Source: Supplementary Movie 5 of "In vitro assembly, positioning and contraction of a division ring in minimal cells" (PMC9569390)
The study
The authors put E. coli division proteins (the MinC, MinD, MinE positioning system, and FtsZ with its membrane anchor FtsA) inside cell-sized lipid vesicles, either as purified proteins or made inside the vesicles by the PURE cell-free expression system, and film how they organise. There are no living cells.

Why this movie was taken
It tests one half of the system alone, without FtsZ or FtsA. Vesicles (POPC:POPG 7:3) contain cell-free expression mix, 10 g/L BSA, 50 g/L Ficoll70 as crowder, and DNA templates for mCherry-MinC (2 nM) and a minDE operon (1 nM). All three Min proteins are made inside the vesicles. Magenta is mCherry-MinC, the fluorescent reporter of Min protein location; the membrane has no separate colour here. One panel, a field of many vesicles, confocal; whether it is a single plane or a projection is not stated. Recording began after 30 min at 37 °C. The clock is hh:mm:ss and runs from 0 to 2 h, about 20 s per frame. Scale bar 20 µm.

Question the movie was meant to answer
How do the level and distribution of mCherry-MinC signal in the vesicles behave over time when all three Min proteins are made inside?

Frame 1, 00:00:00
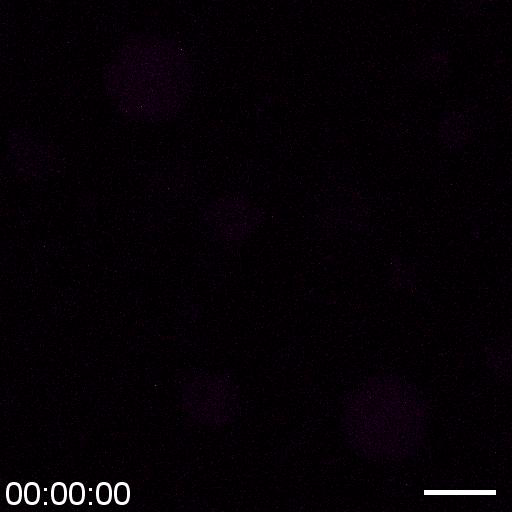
Each lipid vesicle here is a cell-sized reactor. The enclosed PURE system transcribes and translates the supplied DNA into mCherry-MinC, MinD and MinE, inside a membrane containing anionic POPG. From other work, MinD binds ATP, dimerises and inserts its amphipathic helix into such membranes, recruiting more MinD as well as MinC and MinE. MinE then stimulates ATP hydrolysis and releases MinD, which must exchange nucleotide before rebinding. With enough of both proteins, this cycle yields travelling waves or pole-to-pole oscillations. MinC does not drive the cycle but rides on MinD, so mCherry-MinC reports both how much protein is made and, indirectly, where MinD sits. The experiment asks whether synthesis alone can bring the system to the point where it organises itself.

After 30 min at 37 °C, the vesicles hold very little fluorescent MinC: they are barely visible as recorded. Brightened, the larger ones, up to about 23 µm across, appear as filled discs without a distinct rim, so the detectable MinC is mainly in the lumen. Probably expression is at an early stage and mCherry is still maturing, with too little active MinD to gather MinC at the membrane. Noise could hide weak binding, and some of this faint glow may be background from the expression mix.

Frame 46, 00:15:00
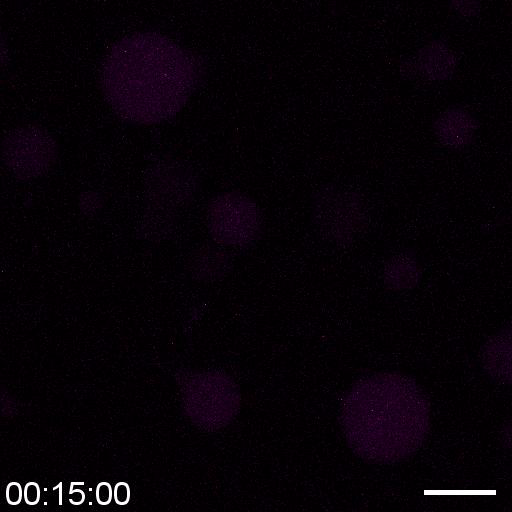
The vesicles are making mCherry-MinC and keeping it: the signal rises gradually and without pause over the 15 min, roughly doubling or more in the larger ones, while the outside stays dark. Bleaching could only lower it, so the rise reflects ongoing translation plus delayed maturation of mCherry made earlier. This growth also means that most of the glow is now expressed protein rather than background.

The new MinC still fills the lumen evenly, with no rim, polar cap or moving patch in any vesicle. Active MinD on the membrane is therefore probably still too scarce to draw in a visible share of MinC, or MinE is releasing it too fast; MinD and MinE are themselves unlabelled, so their levels are unknown. Weak binding could still be lost in noise.

Brightness differs between vesicles. The faint, blurred ones may lie out of focus, or may have encapsulated a less productive share of the expression machinery.

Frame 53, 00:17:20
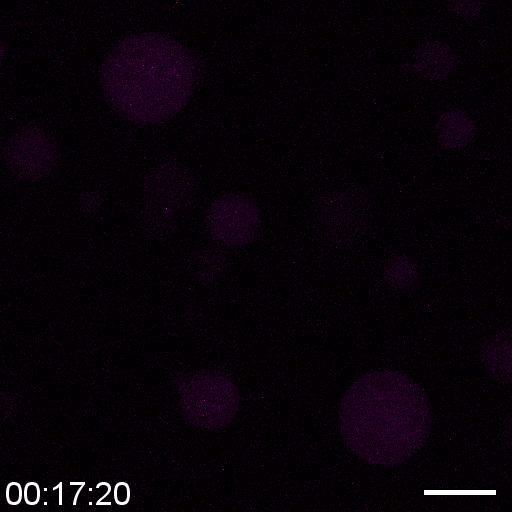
The vesicles continue to accumulate mCherry-MinC without organising it. Over these 2 min 20 s the larger ones gain roughly 10%, in line with the earlier steady rise from translation and mCherry maturation, though single frames flicker by several percent.

MinC still fills each lumen evenly. No vesicle shows a rim, a cap that switches sides, or a lumen that dims and refills, as would be expected if MinD were collectively binding and leaving the membrane. In other reconstituted vesicles, Min cycles typically take from tens of seconds to a few minutes, so a strong oscillation of that kind should have shown here, though a weak or very fast one could be lost in the noise and the 20 s sampling. Probably the MinD/MinE balance has not yet reached the patterning range; more MinC alone would not trigger it.

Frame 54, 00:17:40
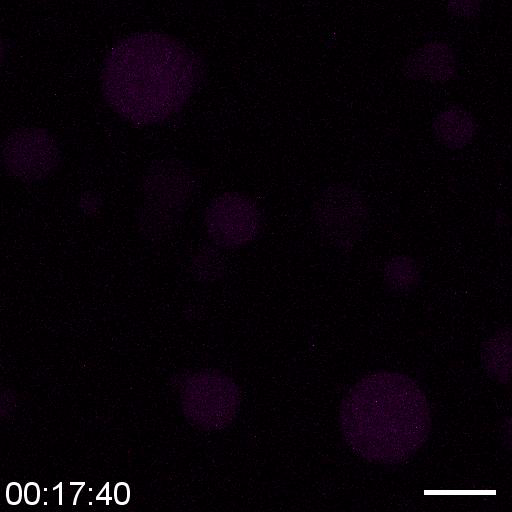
The vesicles did not visibly change over these 20 s. mCherry-MinC still fills each lumen evenly, and the differences in brightness and in the faint vesicles' outlines are no larger than the frame-to-frame noise.

This is too short a time to resolve the slow rise from translation and mCherry maturation, so the frame neither supports nor weakens the case that synthesis is continuing. It is long enough, though, for a collective MinD binding step to start pulling MinC out of the lumen, and no vesicle shows a rim or a one-sided loss of lumenal signal. The vesicles therefore probably remain below the MinD/MinE levels needed for patterning, although weak membrane binding could still be hidden at this signal level.

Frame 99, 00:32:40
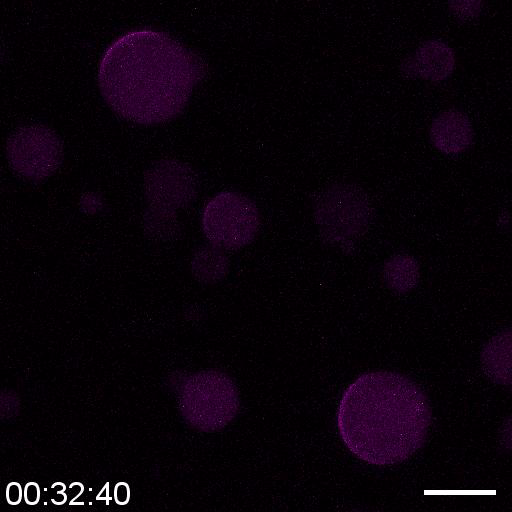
The Min system has begun to organise itself: MinD probably now binds the membrane cooperatively and carries mCherry-MinC with it. Until about 23:00 the lumens only brighten. At 23:20 a MinC arc appears on the membrane of the mid-sized budded vesicle, about 17 µm across. The large lower-right vesicle shows a round patch within its disc at 24:00 (probably membrane seen face-on) and an arc by 25:00; the large upper-left one follows at 26:40. This supports the earlier view that the vesicles were below a MinD/MinE threshold, which continued synthesis has probably crossed.

The arcs recur. In both large vesicles MinC switches between opposite sides with a full cycle of about 50 s, like a pole-to-pole oscillation, although 20 s sampling gives only two or three views per cycle. In the budded vesicle the arc instead circles the rim about every 78 s until 30:20, then stalls on one side for 2 min and fades. The central vesicle has weak, shifting arcs. MinE-driven release of MinD explains this better than tumbling. Vesicles are out of step, as expected of separate reactors, and most MinC stays lumenal.

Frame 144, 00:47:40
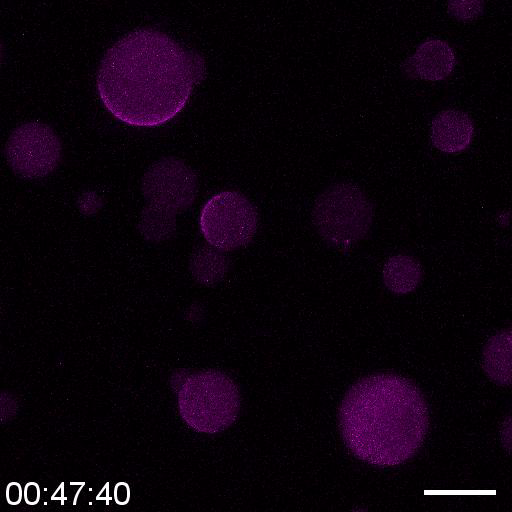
The Min cycle has become stronger in the large vesicles, as expected if synthesis is still adding MinD, MinE and MinC: their mCherry-MinC has risen by about half over these 15 min, and the arcs gain contrast. In both, MinC still alternates between opposite sides about every 45–55 s, while the axis joining the two sides slowly drifts. When the rim is briefly empty and the disc brighter, as at 47:40, MinC has been released to the lumen or lies on membrane above or below focus. At 44:20 it forms a ring within the lower-right vesicle, probably a curved front seen face-on.

The mid-sized vesicles have changed mode. The central one, whose arc was moving, holds it on the left to upper left from about 34:40. The budded one holds a patch for several minutes, loses it and forms another elsewhere. MinD there is probably leaving the membrane too slowly to complete a fast cycle, perhaps because MinE is scarcer relative to MinD. A vesicle about 12 µm across also keeps a weak, fixed arc, so small size does not prevent patterning. The left-edge vesicle, about 16 µm across, remains evenly lumenal.

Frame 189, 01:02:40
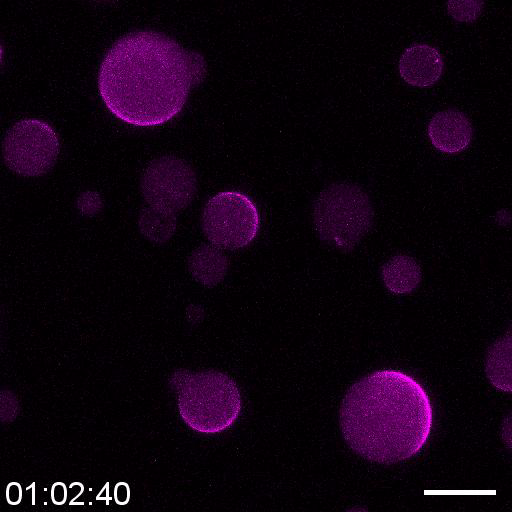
The Min cycle is now robust in the large vesicles: mCherry-MinC arcs are brighter and longer, and the vesicles hold about 40% more MinC than 15 min before. Continued synthesis probably lets more MinD bind cooperatively and recruit more MinC, while MinE keeps the arcs mobile. MinC still goes back and forth between opposite sides in about 50–65 s, on an axis that drifts, so both large vesicles resemble wandering pole-to-pole oscillators. The left-edge vesicle joins them from about 53 min, with a cycle of 50–55 s.

Other vesicles settle. In the central one the MinC domain shifts from the left to the upper right at about 50–52 min and then stays. The budded one gains a lasting arc from about 52 min, first at the upper right and by 59 min at the lower right. These are stationary domains at 20 s sampling, not skipped cycles.

A vesicle about 12 µm across already had a weak, broad rim. Between 53:20 and 53:40 its dim attached bud vanishes and it rounds up with no change in total signal, so the bud probably merged with it, although rolling over could look alike. Its sharper, near-complete rim persists, suggesting uniform MinD binding.

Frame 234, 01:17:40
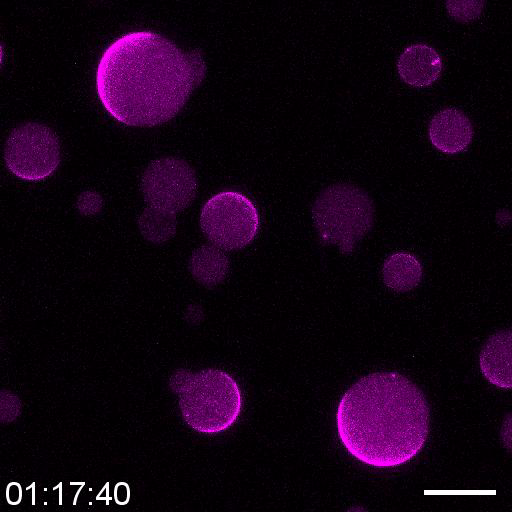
The Min cycle persists, and synthesis continues: the large vesicles gain about 30% in mCherry-MinC over these 15 min. Their mode is changing. Until now MinC mostly jumped between opposite sides; it now often runs round the rim for several turns, reverses direction, and at times alternates again. The cycle has lengthened to about 75–95 s in the lower-right vesicle and remains near 65 s in the upper-left one, where direction is less certain at 20 s sampling. In droplets made with purified Min proteins, standing waves often precede travelling ones, and lower MinE favours travelling (PMC9177070), so rising MinD relative to MinE is a possible cause. At 1:13:00 a ring in the lower-right vesicle probably shows a wave front crossing membrane face-on. The left-edge vesicle, about 16 µm across, also switches sides roughly once a minute.

The central vesicle keeps its arc on the upper right, and the budded one keeps its arc on the lower right, away from its bud, in every frame. MinD is probably held in a stationary domain there, perhaps from a different MinE/MinD ratio.

The roughly 12 µm vesicle keeps its near-complete rim, so a brief pulse is ruled out. Its bright internal speck could be aggregated protein or folded membrane.

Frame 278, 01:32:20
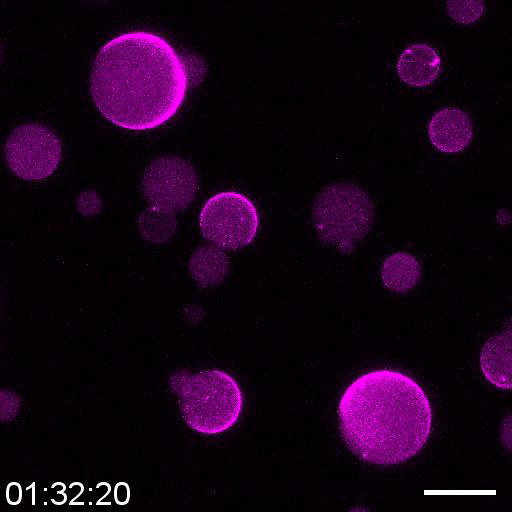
The large vesicles still cycle strongly, so ATP must remain available for MinD to bind membrane and for MinE to trigger its release. Synthesis also continues: their mCherry-MinC rises by about a fifth, at nearly the same absolute rate as before. In the lower-right vesicle, MinC circles the rim with a cycle of about 75–100 s, and from about 1:24 it keeps mainly to one direction. At 1:30:00 it also covers part of the disc behind an oblique border, probably a wave front crossing membrane seen partly face-on. The upper-left vesicle cycles in about a minute.

The left-edge vesicle slows abruptly. It switched sides about once a minute until about 1:22, then holds each arc for 1–2 min with gaps between, and its bare rim at 1:32:20 is one such gap. MinD there is probably lingering longer on the membrane before MinE clears it.

The budded vesicle still holds its lower-right arc and the central one a broadening rim, both stationary. A vesicle about 11 µm across, whose weak arc had wandered, holds it on the right from about 1:18. In the roughly 12 µm vesicle, the bright specks at the rim persist and could be aggregate or folded membrane.

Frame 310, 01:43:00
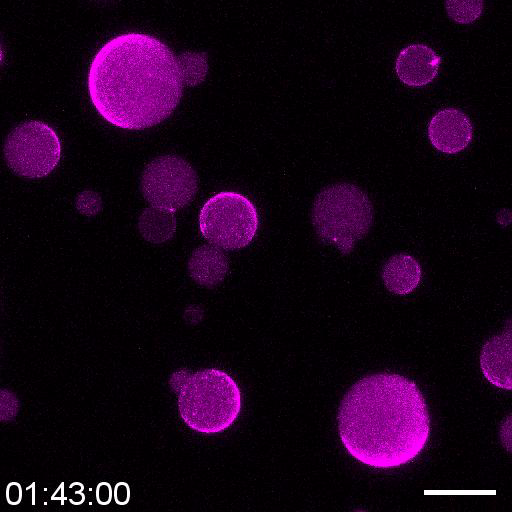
The Min cycle keeps running in the large vesicles with no loss of contrast, so ATP is still supporting it. mCherry-MinC also keeps rising, by about 12% over these 10 min, so the vesicles are probably still making protein, although delayed mCherry maturation could contribute.

In the large lower-right vesicle, MinC completes a cycle about every 70–90 s and reverses its direction around the rim twice. Rings within its disc at 1:38:00 and 1:39:40 are probably curved wave fronts on membrane seen face-on. The large upper-left vesicle does something new: from about 1:36:40 to 1:39:20 it holds two arcs on opposite sides without moving them, then starts cycling again. MinD binding and MinE-driven release must nearly balance during such a pause, since the pattern neither spreads nor clears. Halted oscillations and reversals of circling waves have been seen with cell-free expressed Min proteins in liposomes (PMC6823393).

The left-edge vesicle now holds each arc for about 3 min before MinC moves to another side. The weak arc of the roughly 11 µm vesicle moves from right to left at about 1:33, stays several minutes, and returns to the right by 1:41. The budded vesicle's arc stays put.

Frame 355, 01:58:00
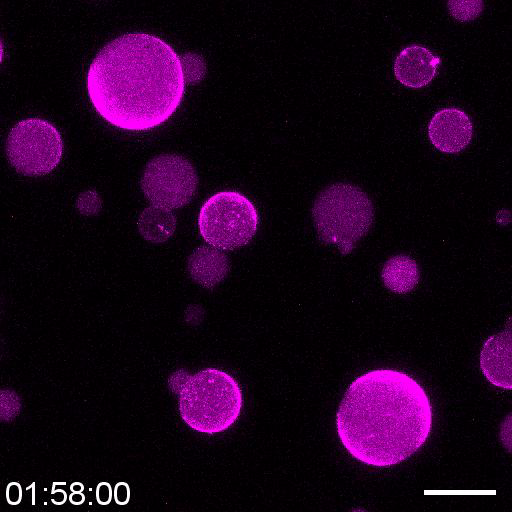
The Min system is still active nearly two hours into the recording, but its cycle now stalls even in the large vesicles. mCherry-MinC rises by a further 12% or so in 15 min, so synthesis or mCherry maturation has not stopped.

In the large lower-right vesicle, MinC circles in one direction about every 90 s until about 1:49. It then holds arcs on two opposite sides, changing only slowly. From 1:54:00 to 1:55:40 the rim is almost gone and the whole disc is brighter; by 1:56:20 opposite arcs return on a new axis and stay to 1:58:00. MinC may have been released to the lumen and rebound, or its domains may have slid onto membrane above and below focus. The large upper-left vesicle likewise holds opposite arcs from about 1:51:40 to 1:55:00, then cycles again. MinD probably stays bound longer as it accumulates, leaving MinE less able to clear it.

The left-edge vesicle's arc glides slowly along the rim. The roughly 11 µm vesicle loses its arc at about 1:52 while its disc centre brightens and its total signal keeps its trend, so MinC was redistributed, not lost. The budded vesicle keeps its lower-right arc and the central one a broad rim, both with small bright puncta, possibly MinC clusters or aggregates.

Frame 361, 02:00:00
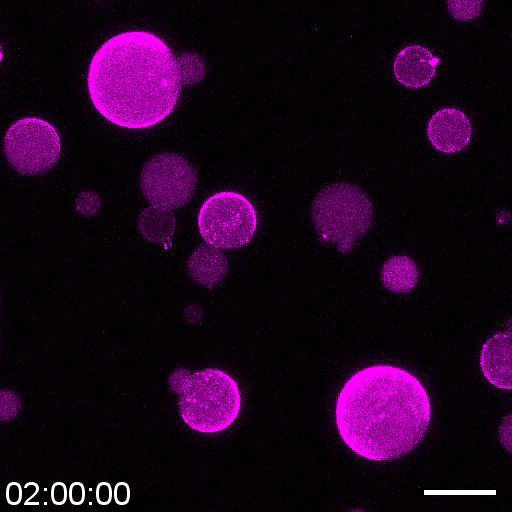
The Min cycle is still running at two hours. The large lower-right vesicle leaves its pause: mCherry-MinC gives up the opposite arcs it had held, gathers at the bottom and lower left by 1:59:00, then extends up the left side and over the top by 2:00:00. At 1:59:40 MinC also forms a ring within the disc, probably a curved wave front on membrane seen face-on. In the large upper-left vesicle, MinC goes from the bottom to the top, then left and back to the bottom, and repeats after about 80 s, slower than the roughly 50 s cycle it began with. MinD is likely binding ahead of each front while MinE releases it behind.

The budded vesicle's lower-right arc and the central vesicle's broad rim persist in every frame, so MinD is probably held there in stationary domains. The left-edge vesicle's arc drifts from the right to the top.

These 2 min are too short to show a trend in MinC level against the flicker, but over the movie it has accumulated without reaching a plateau, even as patterning went from fast alternation to slower circling, pauses and static domains.

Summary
Each vesicle is a separate reactor in which the PURE system makes MinD, MinE and mCherry-MinC. From other work, ATP-bound MinD binds anionic membrane cooperatively and recruits MinC, and MinE triggers its release. MinC is therefore a passenger that reports both its own synthesis and, indirectly, MinD's position. At 0:00 the vesicles held little fluorescent MinC, and until about 23:00 it only accumulated evenly in their lumens. Arcs of MinC then appeared on the membrane, first in the mid-sized budded vesicle (23:20) and then in the two large ones (24:00–26:40), probably because MinD and MinE had reached the range needed for patterning. In the large vesicles MinC at first switched between opposite sides about every 50 s. From about an hour it often circled the rim instead, more slowly (about 60–100 s), and late on it paused for minutes as two opposite arcs before moving again. The budded and central vesicles cycled only briefly and settled into stationary domains, and the left-edge one started at about 53 min and slowed from about 1:22. MinC kept accumulating throughout. ATP and active Min proteins thus lasted the full two hours.

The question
MCherry-MinC increases from barely detectable to bright without pause; its rate rises over the first 40 min or so and falls only slightly in the last 20, so no plateau is reached. Its distribution changes from evenly lumenal (0:00, 17:40) to partly membrane-bound and patterned (from 23:20), with dynamic waves in some vesicles (32:40, 1:13:00, 2:00:00) and static arcs or rims in others (from 34:40 in the central one). A large share stays in the lumen throughout. The movie answers both points clearly. Fast early cycles are only just resolved at 20 s per frame, and membrane out of focus is hard to follow. The level is relative: mCherry maturation and display saturation of the late rims blur the synthesis rate, and MinD and MinE are unseen.

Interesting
First, modes change with time under one recipe: alternation, then circling with reversals, then pauses, while some vesicles freeze. I am fairly sure of the sequence and unsure of the cause. In droplets, higher MinE favours standing waves, and in a model low MinE gives stationary patterns (PMC9177070); in PURE co-expression MinE/MinD falls during the first hour, then levels off (PMC6823393). Rising MinD with relatively less MinE is therefore plausible. Labelling MinD and MinE, or adding purified MinE, would test it.

Second, size may set how long cycling lasts more than when it starts. A vesicle about 17 µm across patterned before the largest, while the left-edge one, of nearly the same size, waited until about 53 min. Yet only the two large vesicles cycled fast to the end; the smaller ones slowed or froze. Unequal encapsulation could do the same, and few vesicles were seen. Cycle length could be measured against diameter in many vesicles, or with purified proteins at set levels.

Third, bright puncta appear, in the central vesicle from about 1:25 and later in the budded one, and a bright speck grows in the roughly 12 µm vesicle after its attached bud vanished at 53:40. These could be MinC clusters, aggregates or folded membrane. Their presence is fairly certain but their nature is not. A membrane dye, FRAP and mCherry alone would help separate these.

